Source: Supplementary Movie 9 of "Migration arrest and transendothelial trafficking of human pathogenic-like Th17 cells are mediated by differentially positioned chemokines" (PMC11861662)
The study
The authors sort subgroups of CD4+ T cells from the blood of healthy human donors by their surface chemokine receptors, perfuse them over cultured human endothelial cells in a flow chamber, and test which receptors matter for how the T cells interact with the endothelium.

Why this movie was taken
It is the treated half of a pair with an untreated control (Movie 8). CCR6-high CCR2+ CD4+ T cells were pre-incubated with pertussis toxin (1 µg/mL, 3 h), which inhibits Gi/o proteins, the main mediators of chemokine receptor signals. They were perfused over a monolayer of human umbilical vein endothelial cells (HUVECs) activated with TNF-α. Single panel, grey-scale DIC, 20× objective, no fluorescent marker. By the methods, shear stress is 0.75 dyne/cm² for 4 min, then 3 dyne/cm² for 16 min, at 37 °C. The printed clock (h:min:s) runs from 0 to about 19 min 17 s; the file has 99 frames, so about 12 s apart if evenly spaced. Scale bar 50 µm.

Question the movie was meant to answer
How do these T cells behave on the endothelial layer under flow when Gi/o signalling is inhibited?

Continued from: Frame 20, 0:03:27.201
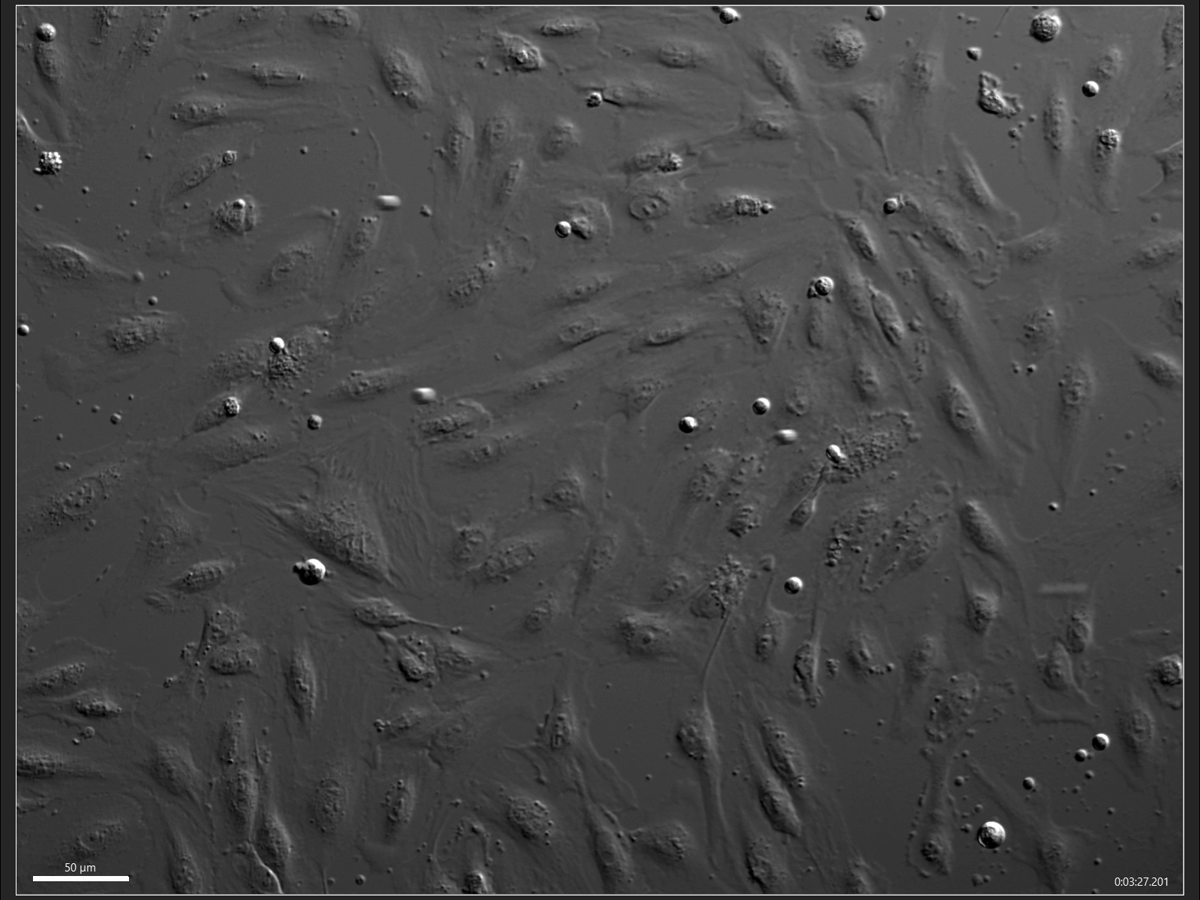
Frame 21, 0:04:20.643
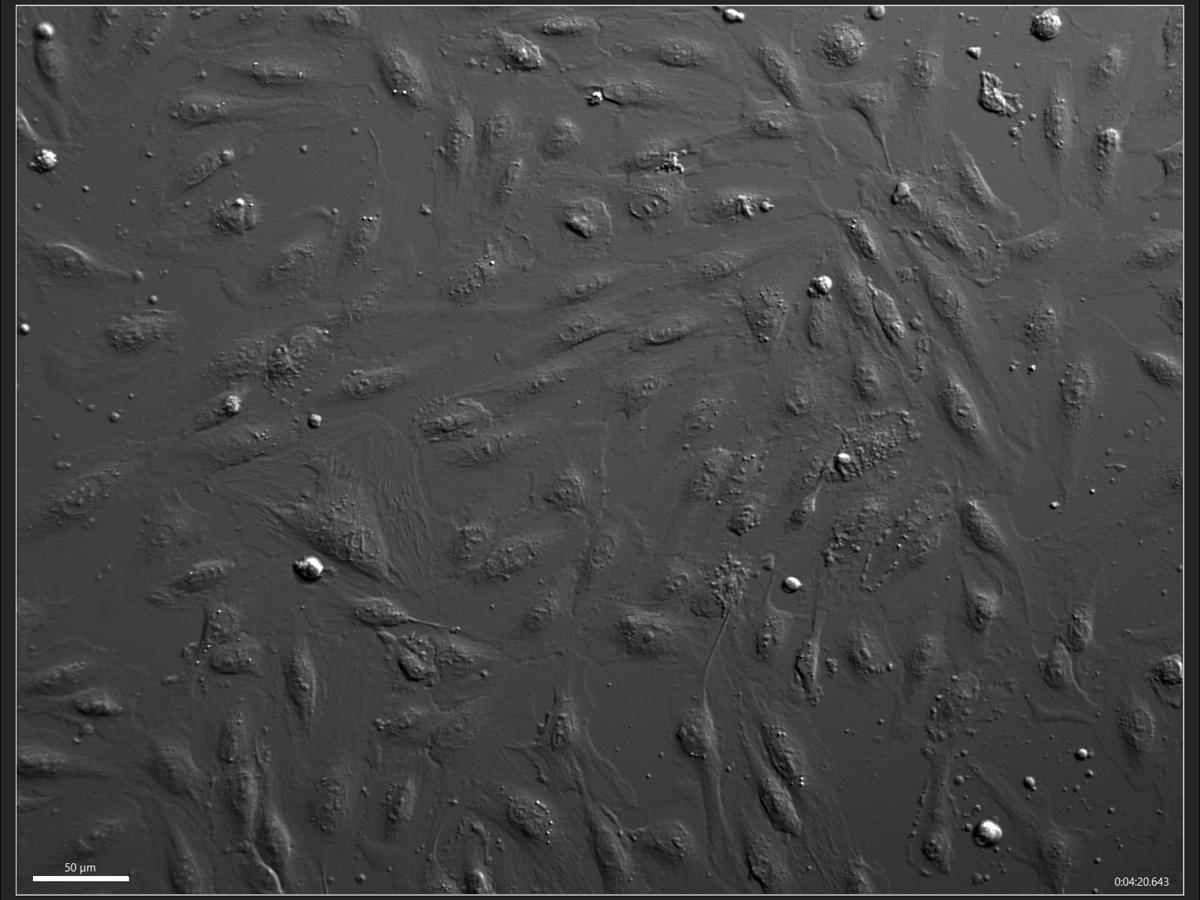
The fourfold rise in shear, which the protocol sets at 4 min, has probably sorted the T cells by how firmly they were attached. Of about ten compact cells at 3:27, four remain, though the 53 s gap hides when each of the others left. Those lost were rolling or newly caught: the two creeping members of the trio, the cell beside the rounded endothelial cell and the other recent arrivals. Those kept had already held for about 27 s or more. Smeared cells near the wall have given way to one long, very faint streak, consistent with faster flow.

The older cell below the trio stays within about 1–2 µm, for nearly two minutes now, with a point facing upstream, either a stretched tether or early shape change. The upper-right cell has probably crept another 7–10 µm across and against the flow and is flat and irregular with a knob behind it: it is crawling. The trio's steadiest member is probably the cell now lying about 6 µm further onto the granular endothelial cell, with short extensions. The upper-edge cell bulges upstream.

Selectin and resting-affinity VLA-4 bonds probably yielded, whereas these few seem to have engaged integrins more firmly despite pertussis toxin.

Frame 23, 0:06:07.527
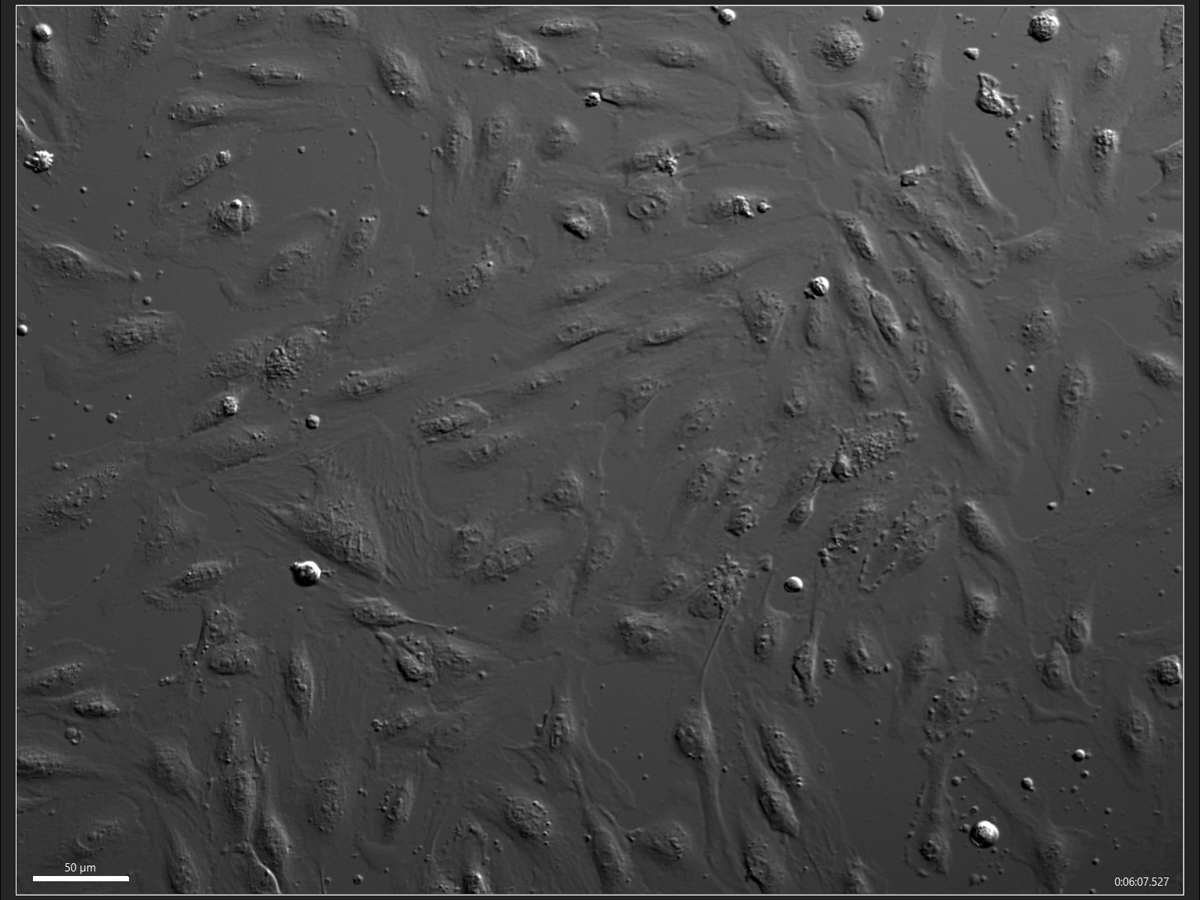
At least one T cell goes beyond tethering here: the bright cell on the granular endothelial cell stays in place but progressively loses its relief, about halfway by 5:14. By 6:07 only a low, dull body remains, blending with the cell beneath. In DIC this fits a T cell flattening or slipping under the endothelium, which would require integrin engagement and actin remodelling despite pertussis toxin, through residual Gi or Gi-independent signals. However, it may be only partly embedded, or may have detached and exposed endothelial material, so transmigration is not proven. In related work with human CD8α+ memory-phenotype T cells, pertussis toxin eliminated transmigration (PMC5869018).

The upper-right T cell keeps crawling: it rounds, then flattens and elongates, and covers about 11 µm across and against the flow.

The long-held cell to the lower left of the granular endothelial cell stays compact after nearly four minutes, about two of them under the higher shear. It shifts 2–3 µm against the flow, so it is not sliding; its earlier pointed shape was transient. Firm adhesion and spreading therefore appear separable. The upper-edge cell draws in its bulge and becomes round.

No new captures or streaks appear, reflecting faster flow or an exhausted T-cell supply.

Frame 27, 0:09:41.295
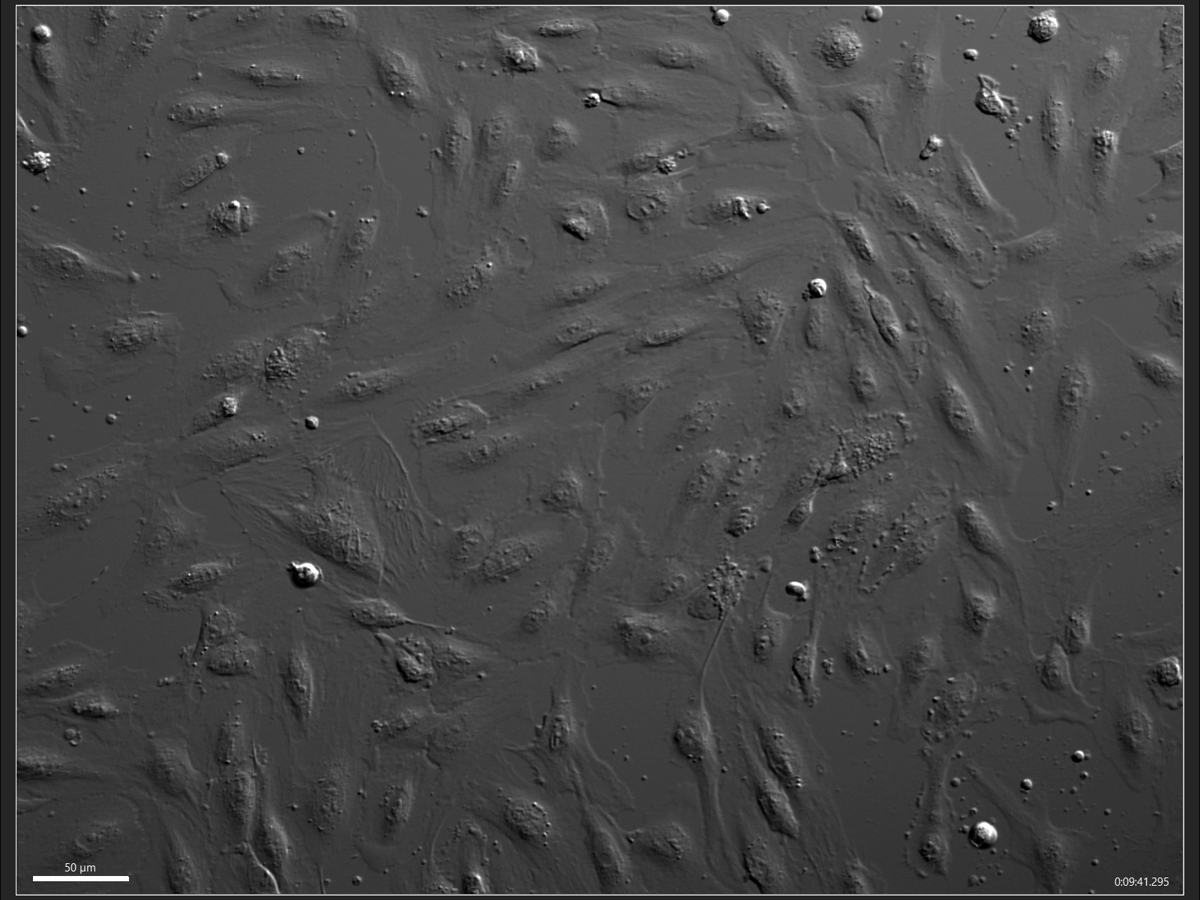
The upper-right T cell keeps crawling on the inflamed endothelium, so pertussis toxin has not abolished polarity and motility in every cell. It travels about 19 µm in 3.5 min, near 5 µm/min, steadily across and partly against the flow inferred from earlier rollers. It alternates between stretched and compact shapes with a small, uropod-like rear knob. Drag cannot explain this path. Such crawling usually needs LFA-1 on ICAM-1 and actomyosin cycling, driven here perhaps by residual Gi or Gi-independent signals.

The long-held cell stays within about 3–4 µm, but it puts out a small bud on its upstream side at about 7:01. By 7:54 the bud is a broad lobe, which then enlarges, so the cell is starting to deform actively before it migrates.

The low body on the granular endothelial cell loses further contour and becomes triangular, while the dark line along its edge sharpens and lengthens. This is compatible with a spread or submerged T cell, or with the endothelial cell pulling on its surface, but proves neither. The upper-edge cell stays round. No new captures are evident.

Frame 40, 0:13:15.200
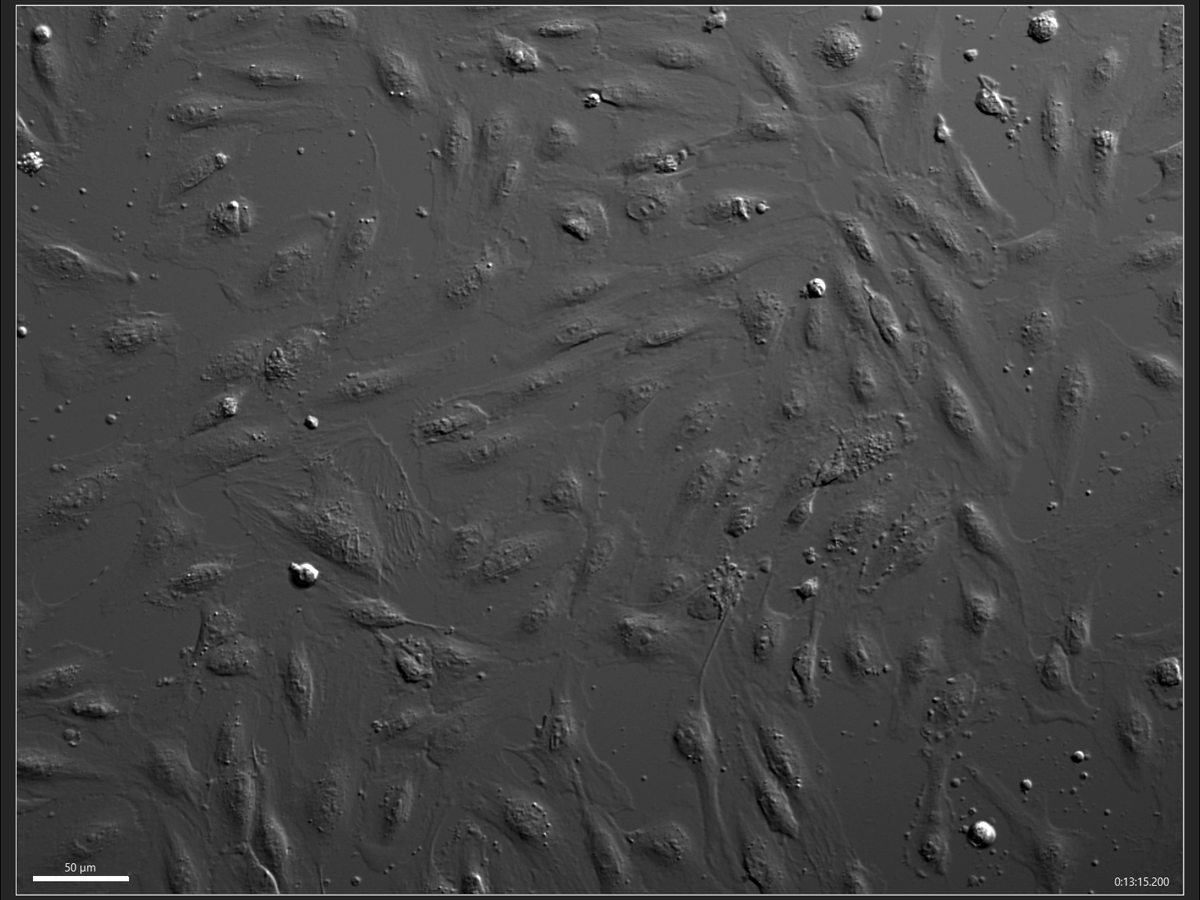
Two T cells that had only held now spread. The long-held cell flattens and starts to creep: from 9:41 to 13:15 its bright, bulky body becomes duller and pointed, while it shifts about 4–6 µm, slightly faster early on. The shift is against the flow, so drag cannot explain it; in other work, upstream T-cell crawling on HUVECs relies on LFA-1–ICAM-1 (PMC6527389). Its lost relief fits spreading or early insertion into the layer, but it has not visibly passed beneath. My claim that firm adhesion and spreading are separable now looks more like a long delay in this cell.

The upper-edge cell, round since about 6:07, begins to deform near 11:10 and by 11:41 is a flat, ragged body, which then shifts about 3 µm downstream. It may be crawling on VCAM-1, which supports downstream movement in other work (PMC6527389), or yielding to drag as it reshapes.

The upper-right crawler keeps its polarised, changing shape and advances roughly 10 µm, mostly before about 11:40, then slows. It may be probing for an exit site.

On the granular endothelial cell, the T cell's fate stays unresolved. No new captures are evident: a few cells act through residual Gi or Gi-independent signals.

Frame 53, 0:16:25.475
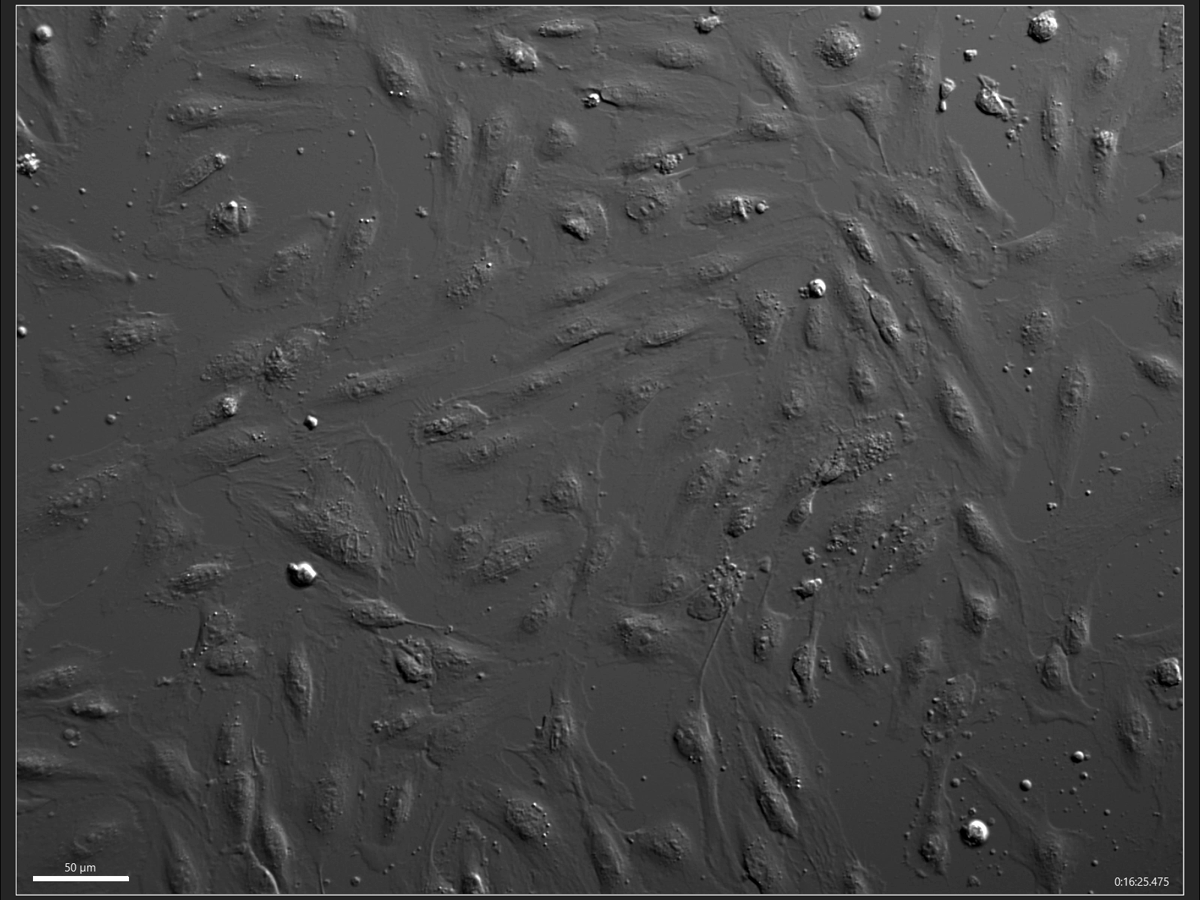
The upper-right T cell resumes crawling, so its earlier slowing was a pause and gives little support to my idea that it was probing for an exit site. It stays nearly still for about 30 s, then travels steadily, covering roughly 18 µm by 16:25 (nearly 7 µm/min), mostly across the flow. It ends stretched, with a narrow waist and trailing knob, as expected if actin pushes the front while myosin pulls in the uropod. It keeps its relief and so remains on top. It crosses a smooth area where I cannot confirm endothelial cover, so ICAM-1 may not be its only substrate.

The upper-edge T cell flattens further and shifts about 4 µm downstream, while a larger round body at the lower right, possibly a dead cell, slides a similar distance without changing shape, as drag predicts.

The long-held T cell stops creeping but becomes broader and two-lobed: it still reshapes, without visible passage beneath the layer. No new captures appear. Motility thus persists in a few cells, probably through residual Gi or Gi-independent signals.

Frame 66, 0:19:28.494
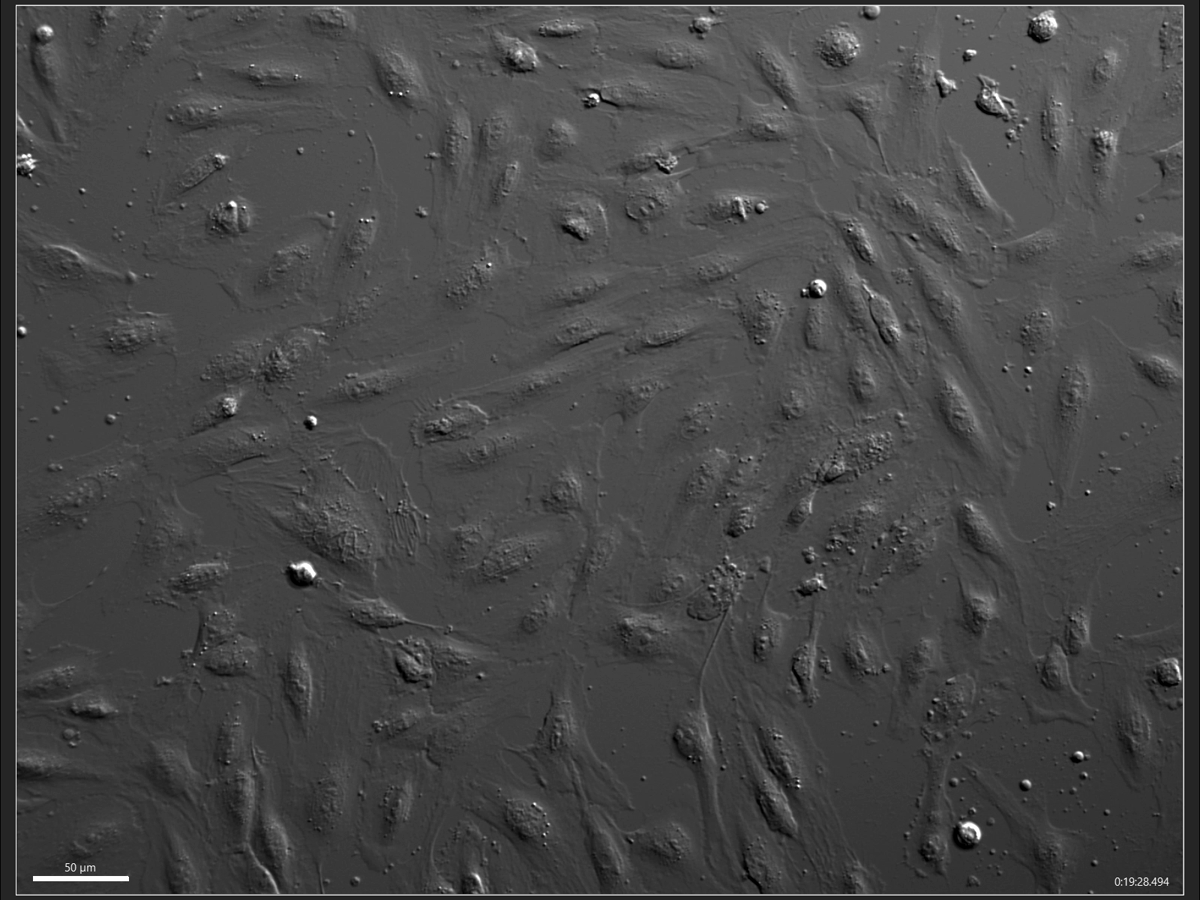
The remaining T cells keep remodelling their shape but now make little net progress, so protrusion continues without efficient migration. The upper-right crawler first stays stretched, then contracts and slips back about 3–4 µm near 18:00 before re-extending, and ends about 5 µm further on, compared with roughly 18 µm over the previous three minutes. Its actin and myosin are probably still cycling, but without a stable front, or with a rear that fails to let go.

The long-held cell passes through compact, elongated and ragged shapes and shifts about 3 µm upstream. It keeps strong relief after some 17 minutes, so my suggestion of early insertion into the layer is weakened: it looks more like reversible flattening on top. The upper-edge cell is broad and ragged, with a thin strand left on its upstream side. The round body at the lower right slides another 4 µm downstream, passively.

No new capture or clear passage beneath the endothelium is visible. Overall, capture and rolling survive pertussis toxin, but most slowed cells were lost around the shear increase, leaving four that adhered, at least three of which changed shape or crawled. This fits impaired Gi-dependent arrest, though only the untreated control can show how large the defect is.

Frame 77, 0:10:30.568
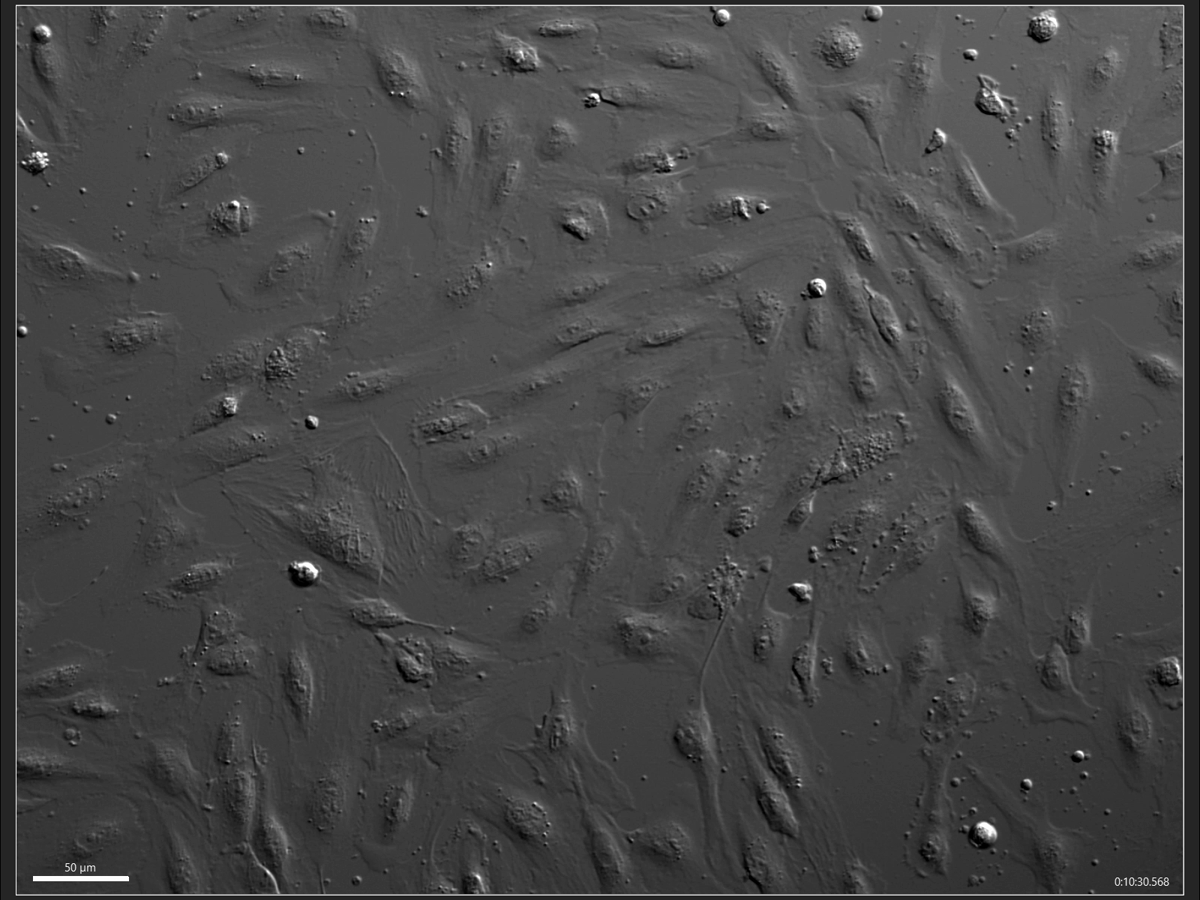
The clock now runs backwards, from beyond 19:28 to 10:30, so the movie is replaying recorded behaviour in reverse and no T cell actually undoes its crawling or spreading. Read in true time order, this stretch separates active T-cell movement from drag. The upper-right T cell travels about 30 µm net, mostly across the flow, in bursts: fastest between about 14:20 and 16:15, then nearly stalled though still changing shape. The long-held cell gains about 7 µm upstream as it loses its compact form. Over the same nine minutes, the round body at the lower right slips about 8 µm downstream without changing shape, as a weakly attached object would. The upper-edge cell covers about 9 µm in the same direction but spreads from a round to a broad, ragged body as it goes, so it is probably a T cell that crawls with the flow or is dragged while actively reshaping.

The endothelium also remodels: a broad cell left of centre appears to draw in its thin margin, leaving wrinkled strands, probably through actomyosin contraction.

The replay shows no further capture or clear transmigration, so the conclusion about pertussis toxin stands.

